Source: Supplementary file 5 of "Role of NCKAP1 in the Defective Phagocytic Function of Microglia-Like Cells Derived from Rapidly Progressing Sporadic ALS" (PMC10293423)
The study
The authors turn human blood monocytes into induced microglia-like cells (iMGs) with GM-CSF and IL-34, compare cells from patients with slowly progressing, ALS(S), and rapidly progressing, ALS(R), disease, and test what NCKAP1, a member of the actin-regulating WAVE complex, does in phagocytosis.

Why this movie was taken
It is one of four live movies of iMGs given latex beads (unmodified ALS(S), unmodified ALS(R), ALS(S) with NCKAP1 knockdown, ALS(R) with NCKAP1 overexpression). This one is ALS(S) iMGs given an NCKAP1 shRNA construct that also carries GFP (green). Red is F-actin (SiR-actin dye), blue is the DNA stain DAPI, and the grey transmitted-light (DIC) image shows the 1.1 µm beads, which were added before imaging. Single panel, scale bar 25 µm. The methods give one frame every 1 min 30 s over 5 h; the file has 161 frames and no printed clock, so its exact time span is unsure.

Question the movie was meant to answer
How do ALS(S) iMGs with NCKAP1 knocked down interact with latex beads over time, and do they take them up?

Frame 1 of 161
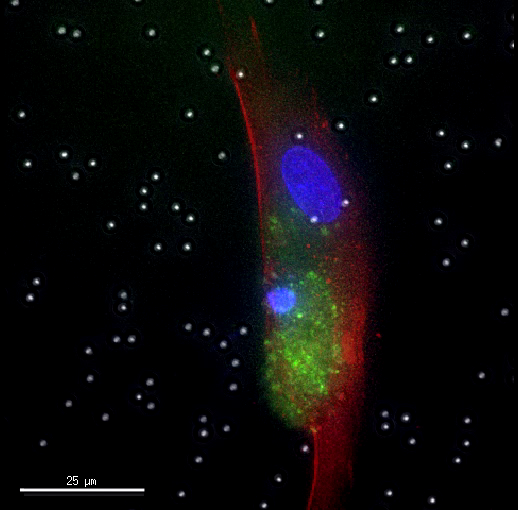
Phagocytosis begins when a macrophage-like cell touches a particle and pushes membrane around it with branched actin. Rac activates the WAVE complex, which turns on Arp2/3; NCKAP1 is a core subunit, so its knockdown should impair the lamellipodia that find beads and perhaps the cups that engulf them. The 1.1 µm latex beads test whether this ALS(S) iMG can still catch and internalise targets.

At the start, the adherent cell material is stretched over more than 100 µm. SiR-actin marks a smooth, slightly concave cable along one flank, which suggests contractile tension, and a broad actin-rich band along the other; no ruffled lamellipodium or actin ring around a bead is evident. GFP, reporting the construct, is concentrated in a granular, rounded region, probably partly in vesicles, although autofluorescent lysosomes could contribute. Beside it lies a compact DNA body about 6 µm wide, well apart from the large oval nucleus. This could be a condensed nucleus of a second, GFP-positive cell lying against a GFP-poor one, or engulfed nuclear debris; one frame cannot decide.

Most beads lie free on the substrate. A few overlap the cell, notably around the oval nucleus, but a projected view cannot separate surface-bound from internalised beads.

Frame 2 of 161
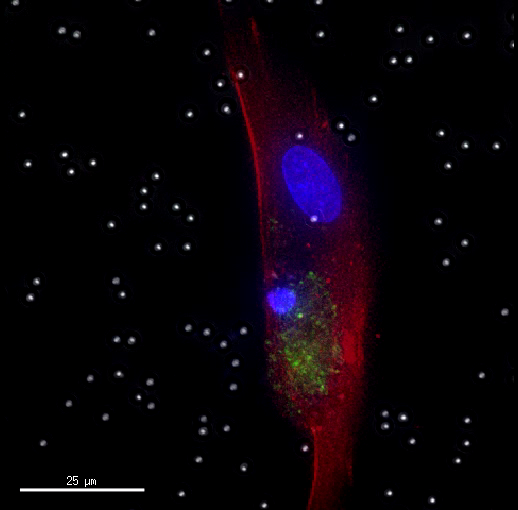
The cell body holds still over this first interval, while the loose beads around it move. The actin cable, the actin-rich opposite flank and both DNA bodies keep their shape and position, and no protrusion or actin cup forms, so the cell is probably anchored and under steady tension rather than exploring. One interval is too short to blame the NCKAP1 knockdown.

The bead at the edge of the oval nucleus has gone from that spot, so it was probably resting loosely on or above the cell, not internalised. A bead now lies about 13 µm away, near the upper flank; if it is the same one, that is within reach of free diffusion for a 1.1 µm particle in 90 s, and some beads off the cell shift too. Two beads beside the nucleus and one at the cable stay put, so they are better candidates for attachment or uptake.

GFP puncta persist in place; the diffuse signal fades together with the background outside the cell, so this is not evidence of GFP loss.

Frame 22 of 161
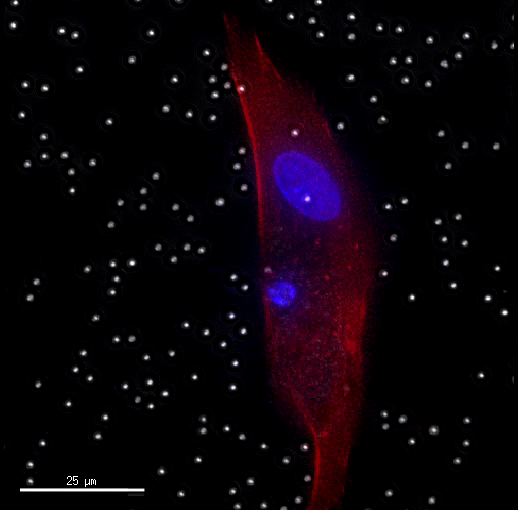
The cell now pulls in its upper end and holds on to the beads it has caught, still without a visible phagocytic cup. Over roughly 30 min the upper tips retract about 3 µm and a concave, actin-lined edge sharpens along the lower flank, so contraction probably outweighs protrusion here. The bead at the upper cable travels with the retracting end. The bead at the nuclear pole shifts steadily about 4 µm across the nucleus, while the nucleus itself moves only about 1 µm but turns by some 13°, probably because the contracting cytoskeleton pulls on it unevenly. That turn swings the pole away from the cable, whereas the bead moves slightly toward it, so the nucleus is not simply carrying the bead.

This slow, directed travel fits coupling to flowing cortical actin or transport inside the cell, and strengthens the case for attachment; neither proves uptake. Other beads appear over the nucleus and then leave, so contact alone is not enough for capture, while more beads settle around the cell.

The GFP puncta fade in place within about 15 min, so the earlier dimming was probably the start of photobleaching; this says nothing about knockdown being lost.

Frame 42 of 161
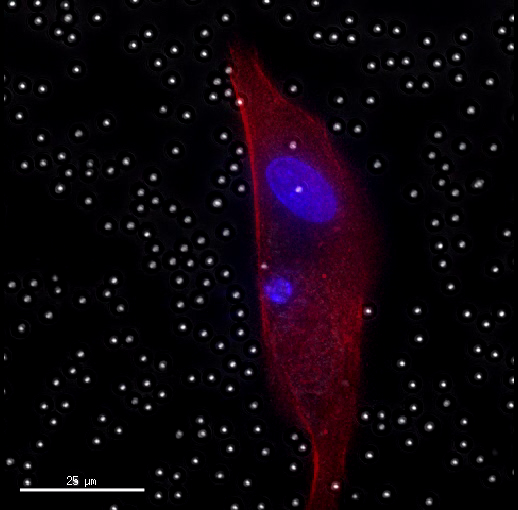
The cell keeps contracting at its upper end, and the beads it holds are drawn toward the nucleus from both sides. The upper tip on the cable side retracts another 6 µm, its neighbour about 3 µm, both fastest early on, and they fray as they narrow; the nucleus completes its turn with about 5° more. The bead at the cable and the one above the nucleus each move over 2 µm toward the nucleus, while the bead over the nucleus moves the opposite way, slows and stops near its centre. Opposing paths rule out stage drift and favour centripetal movement, either retrograde actin flow pulling surface-bound beads or dynein-driven transport of internalised ones; these frames cannot tell which.

A new bead docks beside the actin-rich flank and stays pinned there for about 20 min, with no actin cup or inward movement. Binding without prompt engulfment is what impaired WAVE activity might cause, but one bead is not proof. Beads are increasingly plentiful around the cell and some cross it only briefly, so supply is not what limits capture.

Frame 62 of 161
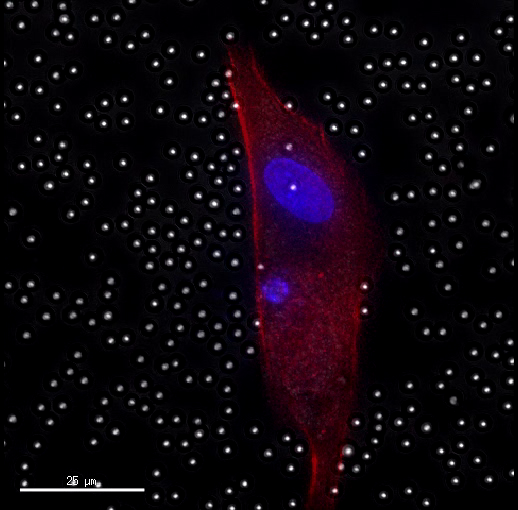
The cell settles from contraction into a near standstill, and its inward bead transport all but stops. Over roughly 30 min, allowing for a slight drift shared by cell and background, the upper tips retract less than 1 µm. The cable and both DNA bodies hold position, while the upper flank opposite the cable becomes more concave, with a sharper actin-lined corner. Tension and adhesion are probably now near balance.

The beads above and over the nucleus move under 1 µm, and the upper cable bead creeps only slightly inward. Such stalling fits slower actin flow or beads parked near the nucleus, so uptake remains unproven.

The bead pinned at the actin-rich flank has now stayed for about 50 min without visible engulfment, and another reaches that flank late on. One bead also stays at the concave upper edge, whereas others touch the cell and leave. Beads crowd beside the cable, yet no lamellipodium advances over them. This is consistent with weak WAVE-driven protrusion, but needs the unmodified cells for comparison.

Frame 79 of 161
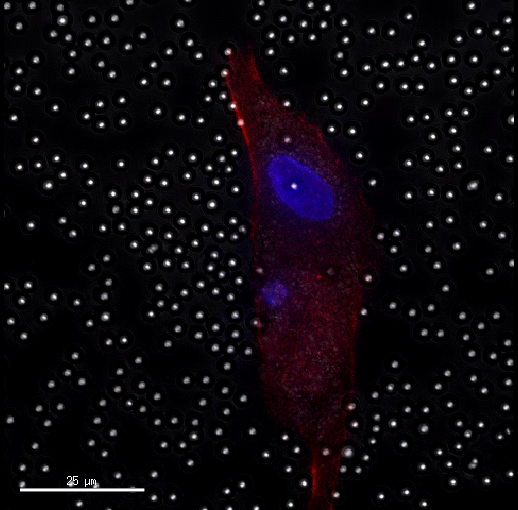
The cell outline barely changes for about 25 min, but the cell begins to lose F-actin signal and DNA stain together, an early sign that its physiology is failing. SiR-actin falls along the whole cable, fastest in the last few minutes: by more than half along the lower stretch and by nearly a third at the upper part, with the tail and opposite flank fading too. DAPI drops by about 30% in the oval nucleus and by nearly half in the small DNA body, and cytoplasmic granules stand out more. Beads on the substrate stay sharp, so a focus change does not explain this, and the speeding-up argues against steady bleaching. The oval nucleus gains a notch and narrows at its upper end; disassembly of the cable could alter its load, although the flank does not yet bulge.

Inward bead transport has not resumed: the bead above the nucleus shifts about 1 µm away from it, and the one over the nucleus stays put. One flank bead slides along the edge, indicating a loose hold, while its neighbour remains pinned. New beads contact the upper cable and tip. A slightly defocused one appears at about frame 76 some 10 µm inside the flank and stays; with no visible entry path or actin cup, it probably settled onto the cell's upper surface.

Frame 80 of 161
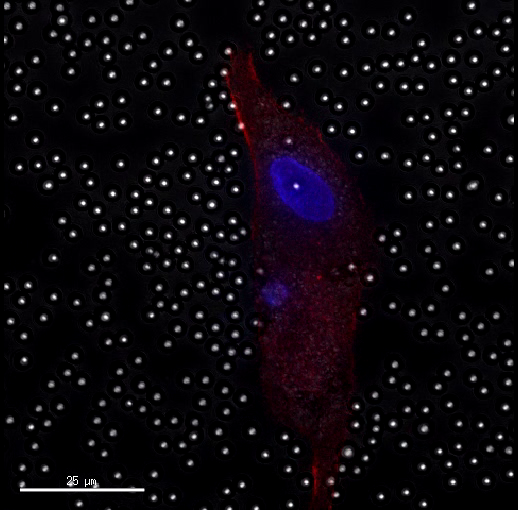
The region around the oval nucleus shifts as a unit, which suggests that the cell is holding its two nuclear beads rather than letting them wander. The nucleus, the bead over it and the bead above it all move 0.3 to 0.5 µm away from the cable, and the neighbouring cable stretch moves slightly with them. The small DNA body and the settled background beads stay still, so this is not stage drift. Such shared movement fits beads embedded in, or firmly attached to, the same cytoplasm, but does not prove uptake.

The cell keeps losing F-actin signal: the cable dims by a further 10 to 25% in this single interval and DAPI by a few per cent, so the decline is continuing. The flank still does not bulge and the nuclear notch gets no deeper, so tension has not visibly given way. One bead slides about 0.7 µm along the upper cable toward the nucleus while its neighbour stays put, perhaps on locally flowing actin.

The defocused bead over the mid-cell stays in place, so this one is being retained. A second, sharp bead now touches the cell about 4.5 µm nearer the flank. No cup or lamellipodium appears.

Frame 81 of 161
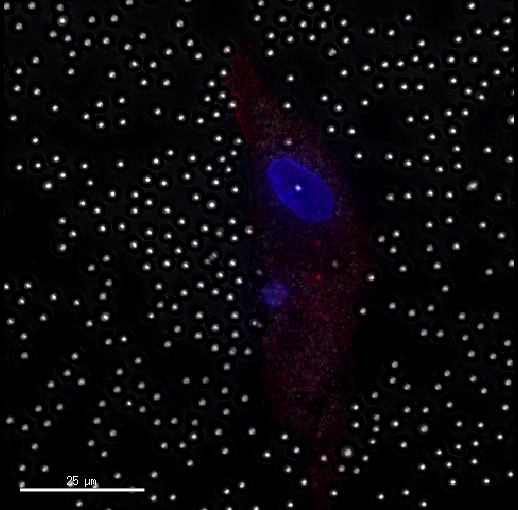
The cell's actin scaffold appears to give way within this one interval. SiR-actin falls by nearly 60% along the upper cable and the lower tail and by more than a third along the opposite flank, ending a fade that had been gathering speed. The beads remain just as sharp, the small actin punctum in mid-cell stays as bright and DAPI loses only about 7%, so neither defocus nor general dimming explains it. Rapid disassembly of F-actin is the simplest reading, though loss of the dye from a leaking cell would look similar. The outline barely moves, so adhesion to the substrate probably still holds the cell's shape for now; the upper tips look frayed and no longer carry a bright edge.

The nucleus moves back about 0.3 µm toward the cable, but its two beads do not follow, so the shared shift in the last note was weak evidence for attachment.

The bead that had been sliding along the upper cable is gone. One now sits just outside the cell about 3 µm nearer the nucleus; if it is the same bead, it came free as the cable faded. The mid-cell bead stays close to its place, the sharp bead that touched beside it has left, and no actin cup appears.

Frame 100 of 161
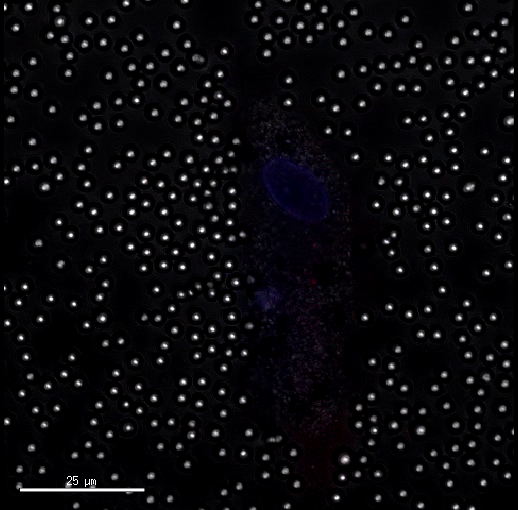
The cell collapses and is probably dying: the actin cable is gone, smooth swellings form at the edge, and the DNA stain drains from both DNA bodies. Starting just after the cable fades, the flank opposite it swells outward by roughly 3 to 5 µm until about frame 95, without the granules that fill the cytoplasm, and a second, smaller swelling forms beside the lower tail. Neighbouring beads are pushed outward up to 2 µm and no cup forms. Pressure-driven swelling of membrane no longer braced by a cortex fits best. Lowering Arp2/3 also causes blebbing in T cells [PMC7028084], but the NCKAP1-overexpressing cell and an unmodified ALS(R) cell in the companion movies go through similar F-actin loss, smooth swelling and DAPI loss, so the knockdown need not be the cause.

SiR-actin then fades nearly everywhere, and DAPI in the oval nucleus falls by about three-quarters in 30 min, leaving a thin, sharp rim. The sharp rim, granules and substrate beads argue against defocus, and a DAPI signal that was stable for the first hour argues against simple bleaching. The nucleus does not shrink, so this does not look like classical apoptotic condensation, and beads still skirt the former upper tip.

The beads at the nucleus and in mid-cell dim between about frames 84 and 90 but leave dark, ring-like marks in place. Since beads on the substrate stay sharp, these were probably lifted out of focus as the cell swelled, not released.

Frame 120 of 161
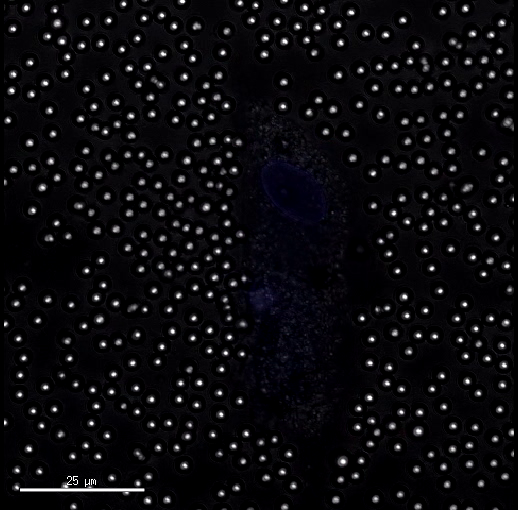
The cell is now inert and probably dead, and beads lie against its borders without entering. Over roughly 30 min the oval nucleus and the small DNA body keep their size and separation, apart from a slight drift shared with settled beads, while the granular lower cytoplasm slides about 1 µm toward the former cable, slow enough to be passive settling. The bulge flank does not visibly advance further, and a faint bead there holds its place. Beads crowd and jostle beside the former cable, yet few cross onto the granular cytoplasm.

SiR-actin in the mid-cell puncta and lower tail fades within about 10 to 15 min, and DAPI dims further. Because beads still avoid the tail and upper tip even though their label is gone, the cell remnant still occupies that ground.

The two nuclear beads are still there: one persists as a faint spot over the nucleus, and the one above it brightens again inside its dark ring, both in their earlier positions. They have therefore been held through the collapse, which makes firm attachment or uptake likelier than loose contact, although depth is not shown. Lack of new uptake in this interval says little about NCKAP1, because a cell without visible F-actin could hardly engulf.

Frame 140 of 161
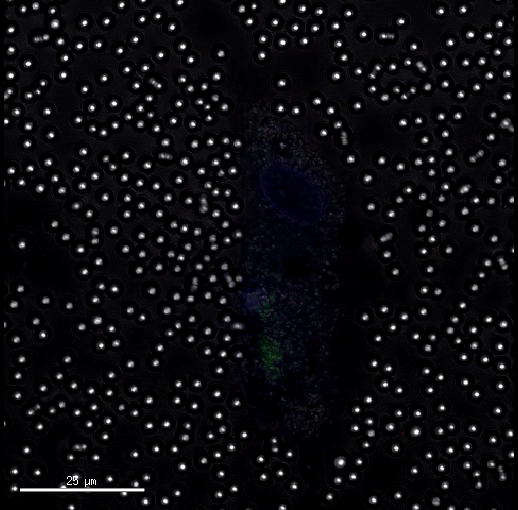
The cell remnant keeps its shape and nuclei, but GFP-channel signal returns to a granular patch beside and below the small DNA body, near where it began. It is faint by about frame 127, rises over some 20 min, and spreads upward to that body. New GFP is unlikely in a cell that has lost its F-actin signal and DNA stain. Brightening confined to granules fits GFP leaving an acidic, quenched state as lysosomes lose acidity, or rising autofluorescence in a degenerating cell. A granular rise in this channel also follows F-actin and DAPI loss in the companion NCKAP1-overexpressing cell, so it is not specific to knockdown. SiR-actin and DAPI do not recover, so a general return to focus is unlikely. This revises my earlier photobleaching reading: complete, irreversible loss of the signal is no longer safe.

The mid-cell dark gap, left where a bead had defocused, travels nearly 5 µm toward the oval nucleus and former cable flank. That bead is probably held only loosely on the remnant, whereas the two nuclear beads keep their places. Several beads hold their places along the border and none crosses into the cytoplasm, as expected of a cell that can no longer engulf.

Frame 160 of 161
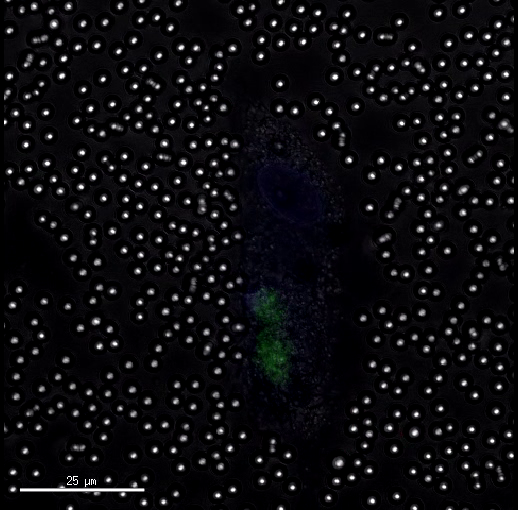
The granular region beside the small DNA body keeps gaining GFP-channel signal, while the rest of the remnant stays nearly static apart from one abrupt slip. Over roughly 30 min the two faint patches brighten steadily, widen and merge, more than doubling in area, yet the oval nucleus and most of the cytoplasm remain dark. Freely soluble new GFP should spread through both, so the signal is more probably held in vesicles, as GFP or autofluorescent lysosomal material, or in a separate cell or engulfed remnant around that DNA body. The smooth rise with no recovery of SiR-actin or DAPI makes refocusing less likely, but pH recovery and stress-related autofluorescence remain indistinguishable.

Between frames 151 and 152 the lower granular cytoplasm jumps about 0.8 µm toward the bulge flank, undoing part of its slow slide, and the mid-cell dark gap jumps about 4 µm the same way. The surrounding beads do not move, so this is not stage drift; a sudden slip or release of strain in a passive remnant is a good guess. The gap's earlier travel was therefore not sustained inward transport.

The oval nucleus keeps its size. The bead above it stays put inside its dark ring, and a faint spot still marks the other bead over the nucleus. Beads along both borders hold their places without visible entry, which no longer tests uptake in a cell this compromised.

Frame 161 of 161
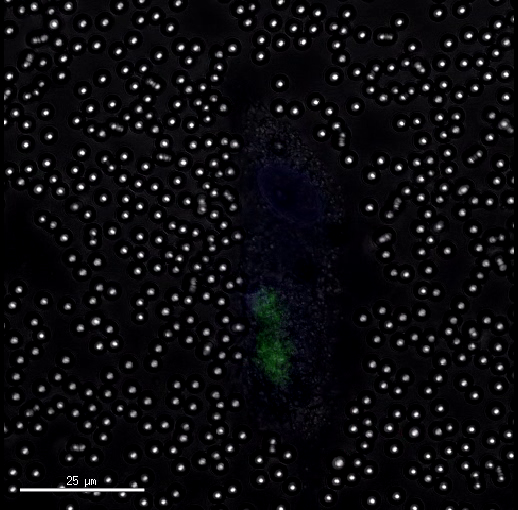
The cell ends the movie inert, with no new capture or engulfment over this last interval. The oval nucleus, small DNA body and dark mid-cell gap stay in place, and the granular GFP-channel patch changes too little to interpret.

Nearly all the beads also hold position; a new bead signal appears only far from the cell. Because 1.1 µm beads diffuse visibly when free, most have probably settled or stuck to the substrate. A living cell would now have to reach out to meet them, and this one shows no protrusive actin, so late non-uptake says little about NCKAP1. A bead-free strip several micrometres wide still borders the granular cytoplasm on the bulge flank, probably thin cell margin or the swollen remnant excluding beads.

Overall, this cell held a few beads and drew some inward in the first hour, and the two at the nucleus are still there at the end, but it showed no clear cup or confirmed uptake before its actin scaffold failed at about 2 h. Only those first two hours bear on reduced WAVE activity after NCKAP1 knockdown, and one cell that then apparently died cannot establish cause.

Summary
Phagocytosis needs bead capture, WAVE–Arp2/3-driven membrane extension and inward transport; NCKAP1 loss should weaken the extension. Times use 90 s per frame, as the clocks on the companion movies show. In the first hour (frames 1–42), the cell retracted its upper tips by about 6 to 9 µm beside a tense actin cable and its nucleus turned by nearly 20°. It drew one bead over the oval nucleus and another toward it from the opposite side. Contraction and transport then nearly stalled (1–2 h), while beads pinned at the edge met no visible actin cup. From about frame 65, SiR-actin and DAPI declined together, and at frame 81 (2 h) most of the cable signal was lost within 90 s. Smooth swellings then pushed the opposite flank out by roughly 3 to 5 µm by frame 95, and DAPI drained from both DNA bodies, leaving a nuclear rim. Substrate beads stayed sharp throughout, so this was not defocus. The cell had probably died by about 2.5 h; from frame 127 to the end (4 h) granular GFP-channel signal returned in an inert remnant.

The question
The movie answers partly, and only for its first two hours. The cell touches many beads, holds some at its edges for tens of minutes and moves a few inward (frames 1–62), but most contacts end without visible capture, and no actin cup or bead entry is seen. The unmodified ALS(S) cell in the companion movie gathers far more: about 37 beads over the cell by 1 h, against about five well inside the outline here, although more than twice as many beads lay in this field. This fits inefficient capture after NCKAP1 knockdown, but it compares one cell with one cell, and beads over a cell are not proven to be inside it. Late non-uptake is uninformative, because the NCKAP1-overexpressing cell and an unmodified ALS(R) cell go through a similar loss of F-actin and DAPI, so the collapse is not specific to knockdown; light damage is one possible shared cause. Knockdown level is not measured, blood cells also carry the paralogue HEM1 [PMC11254771], and fly macrophages lacking SCAR/WAVE still engulf debris [PMC7262594], so some uptake could persist.

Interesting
1. Two beads approached the nucleus from opposite directions and stayed to the end, through the collapse of the cell (frames 1–161). Transport may survive weak protrusion. Movement and retention are clear; internalisation is uncertain. Test with z-stacks, membrane and LAMP1 labels, outside-only bead staining, and dynein or myosin inhibitors.

2. GFP-channel signal vanished by about frame 42, then returned in granules near the small DNA body (frames 127–161). The return is clear and follows F-actin and DAPI loss, as it does in the overexpressing cell; its cause is not known. Lysosomal pH recovery or autofluorescence of a degenerating cell could explain it. Test with a pH sensor, GFP-negative controls, spectral imaging and a viability dye.

3. A compact DNA body persisted beside the GFP-rich region throughout, losing its DAPI along with the oval nucleus. It could be a second cell's condensed nucleus, or engulfed remains, which would show that this cell can ingest large targets despite poor bead uptake. A similar body lies beside the overexpressing cell, so such remnants occur in these cultures. Persistence is clear, identity a guess. Test with membrane labelling, lamin and cleaved caspase-3 staining, and z-stacks.

